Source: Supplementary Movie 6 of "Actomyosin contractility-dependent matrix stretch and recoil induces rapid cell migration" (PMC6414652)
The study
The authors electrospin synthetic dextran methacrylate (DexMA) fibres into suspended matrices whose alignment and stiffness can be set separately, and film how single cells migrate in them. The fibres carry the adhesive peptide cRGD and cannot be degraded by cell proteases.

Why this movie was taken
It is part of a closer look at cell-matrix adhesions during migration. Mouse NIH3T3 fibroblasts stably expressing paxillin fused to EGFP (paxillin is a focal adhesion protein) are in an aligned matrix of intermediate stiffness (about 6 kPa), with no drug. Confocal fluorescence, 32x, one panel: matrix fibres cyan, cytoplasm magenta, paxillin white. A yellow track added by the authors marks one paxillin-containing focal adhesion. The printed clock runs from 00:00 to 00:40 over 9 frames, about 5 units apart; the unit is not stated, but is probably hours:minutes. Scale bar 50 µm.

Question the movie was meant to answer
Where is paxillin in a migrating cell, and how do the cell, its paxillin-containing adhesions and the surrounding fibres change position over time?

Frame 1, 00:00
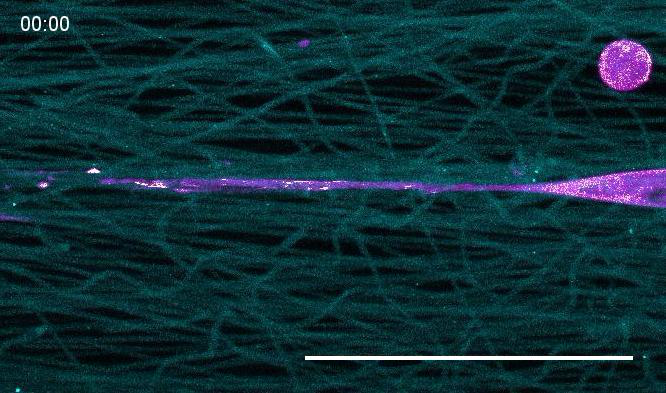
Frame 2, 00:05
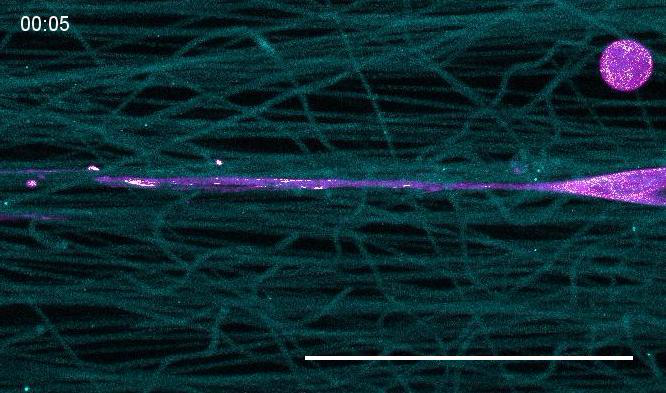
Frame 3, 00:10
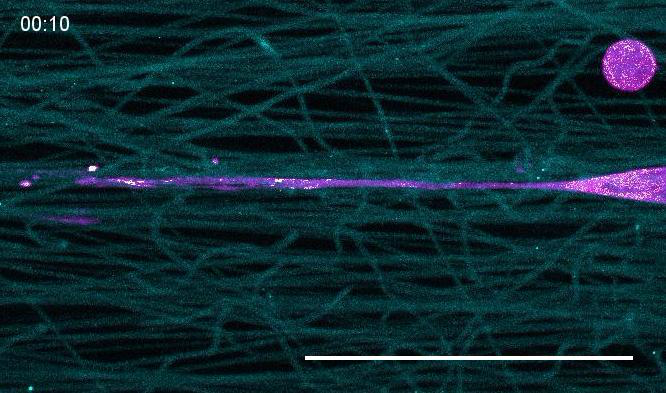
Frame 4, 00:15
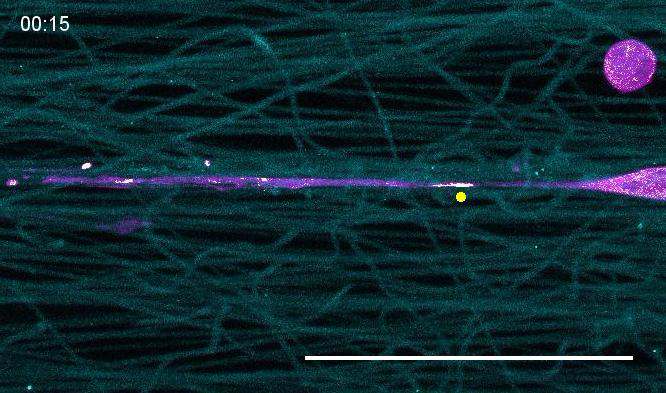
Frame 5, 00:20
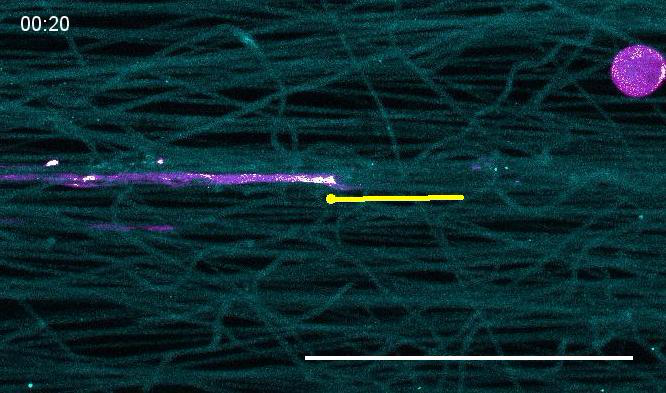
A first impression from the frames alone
The fibre bed closes sideways behind the departing cell body, mostly at and after the rupture. Seen: the notes follow motion along the fibres, but there is also transverse motion. A bright speck on the far side of the axis from the round cell moves toward the axis by about 4 µm over the movie, and a second, fainter speck on that side by about 3–3.5 µm. A dark inter-fibre gap there shifts the same way by about 2 µm. The round cell moves about 1 µm in the opposite sense, toward the axis. The gap between round cell and first speck falls from about 25 to 20 µm: about 0.7 µm before 00:15, about 2 µm across the rupture, and about 2 µm more by 00:40. Stage drift cannot move the two sides toward each other. Inference: the body, about 6 µm wide where it leaves view, may have wedged the bed open so that it closes slowly behind. Alternatively, the matrix may narrow as it is stretched lengthwise between the recoiling tail side and the body side. Either would be a mechanical wake that along-axis adhesion tracking misses. All distances here are rough readings from the contact sheets.

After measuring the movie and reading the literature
Fibres close in sideways when cell tail snaps
In three of four filmed cells whose stretched rear snapped in an aligned fibre mat, fibres beside part of the cell's former position moved toward each other as the mat sprang back lengthwise, in the main movie by about 1 to 2 micrometres, for a reason that was not tested.

Two limits come first. Passage of a cell without rupture, the test that would separate recoil from a body wedge, was not measured, and no depth data exist. What follows is a seen displacement with an inferred cause.

The first reader said fibres beside the departing cell close sideways, mostly at and after rupture. That is right, but two of its markers mislead. The gap between round cell and speck does fall from about 25 to 20 µm. Yet fibres at the axis drift the same way as the specks, leaving about 2 µm of true approach, and the round cell moves against its neighbouring fibres.

Fibre tracking avoids both. Over the movie the upper flank narrows by 12.6±0.9% and the lower right by 6.6±0.7%; a synthetic 5% squeeze was recovered correctly. Upper narrowing starts slowly before the rupture, is fastest across it, and mostly accumulates afterwards. The lower left reopens and the far lower right spreads, so this is not uniform.

Closing across a rupture was clear in 3 of 4 events measured: this movie, Movie 5 and Movie 2's slingshot clip. Movie 4 is mixed. It is local in the other movies: in Movie 2 the flanks part further along, near where the cell arrives, and in Movie 5 the far left does not converge. A stiff-matrix clip shows almost no sideways motion, but its cell barely moved.

My favoured reading (about 50%) is ordinary mechanics: contraction makes fibres bow outward and release pulls them straight. Movie 2 shows bowed fibres before and straighter ones after, and Movie 4's flanks part before its rupture. Against it, Movie 6's late 7.1% narrowing comes with only 1.1% lengthening, and lower-right closing at rupture has no clear lengthening. Relaxation, pulling from outside the view or slight tilt may add to it. A wedge may contribute a slot about 1 µm wide that closes only where the body had been, but the left half of the upper flank, far from the body, narrows more than the right.

Late closing recurred in Movie 2 but reversed in Movie 5, so I give a genuine slow lateral wake about 10%.

The source paper describes gathering, recoil and relaxation and draws bowed fibres relaxing in Fig 6c; Fig 4a includes oblique bead tracks, while its numbers are along fibres. Supplementary Fig 5b shows this movie for paxillin only. The authors told reviewers that relaxation is quick and incomplete. Apart from the source, no paper was opened; search openings showed related network mechanics. I score it a new case of a known kind.

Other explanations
1. Body wedge (reader's first idea): the body held the bed open. For: a slot of about 1 µm closes only at x 460-640, about half of it in the rupture interval, not beside neck or tail; Movie 2 flanks part where the cell arrives. Against: slot is far smaller than the body width (28-38 px at x 600-640), and the upper flank narrows along its whole length, left half -15.0±1.2% versus right half -11.1±0.6%, the opposite of a body-centred effect. About 15% as main cause; about 50% that it contributes at right.
2. Slow relaxation, or pull by the cell out of view or by neighbours. For: the larger, late part of the closing has little axial strain, and the far lower right spreads while the near field compacts. Not separable in 9 frames. About 20% as main cause.
3. Tilt or z-shift of a suspended mat. For: untested, no z-data. Against: stable sharpness; tilt alone would need about 28 degrees for 12% (inference). About 8%.
4. Stage drift: cannot produce convergence; explains about half of speck travel.
5. Tracking error: unlikely in Movie 6 (synthetic test, visible bands in the kymograph), but not excluded for individual bands of the rupture pairs in Movies 2, 4 and 5. The synthetic test was not repeated on those movies.

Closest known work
Only paper opened: PMC6414652 (the source). Same: the rupture, recoil and relaxation of gathered matrix, including a drawing of bowed fibres relaxing. Left as new: the sideways component measured in numbers, and its continuation after rupture in the main movie.
Search openings only, not opened: PMC2691583 (strain-induced alignment and densification in collagen gels; imposed strain, no migrating cell); PMC11244807 (model of cell-induced densification by compressive instability; no release); PMC9098560 (3D fibre deformation around migrating cancer cells in collagen); PMC7480866 and PMC12307229 (model of cells pushing through matrix; immune cells dilating a path). No result described flank closing at tail rupture, but with openings only this is weak evidence.

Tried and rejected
Round cell as flank marker: rejected, it moves against nearby fibres. Raw speck travel as closure: about half is drift. Local wedge as main cause: upper flank narrows at least as much far from the body. Pure axial stretch for the whole time course: not enough after 00:20. Movie 2 stiff clip moves only 0.1-1.1 px sideways, but that cell hardly moved, so it controls for tracking and drift, not for passage without rupture. Not done: continuous soft and intermediate clips, slot measurement in other movies, synthetic test on other movies, statistics across events. Movie 3 (206x149, transmitted light) is unusable for fibres.

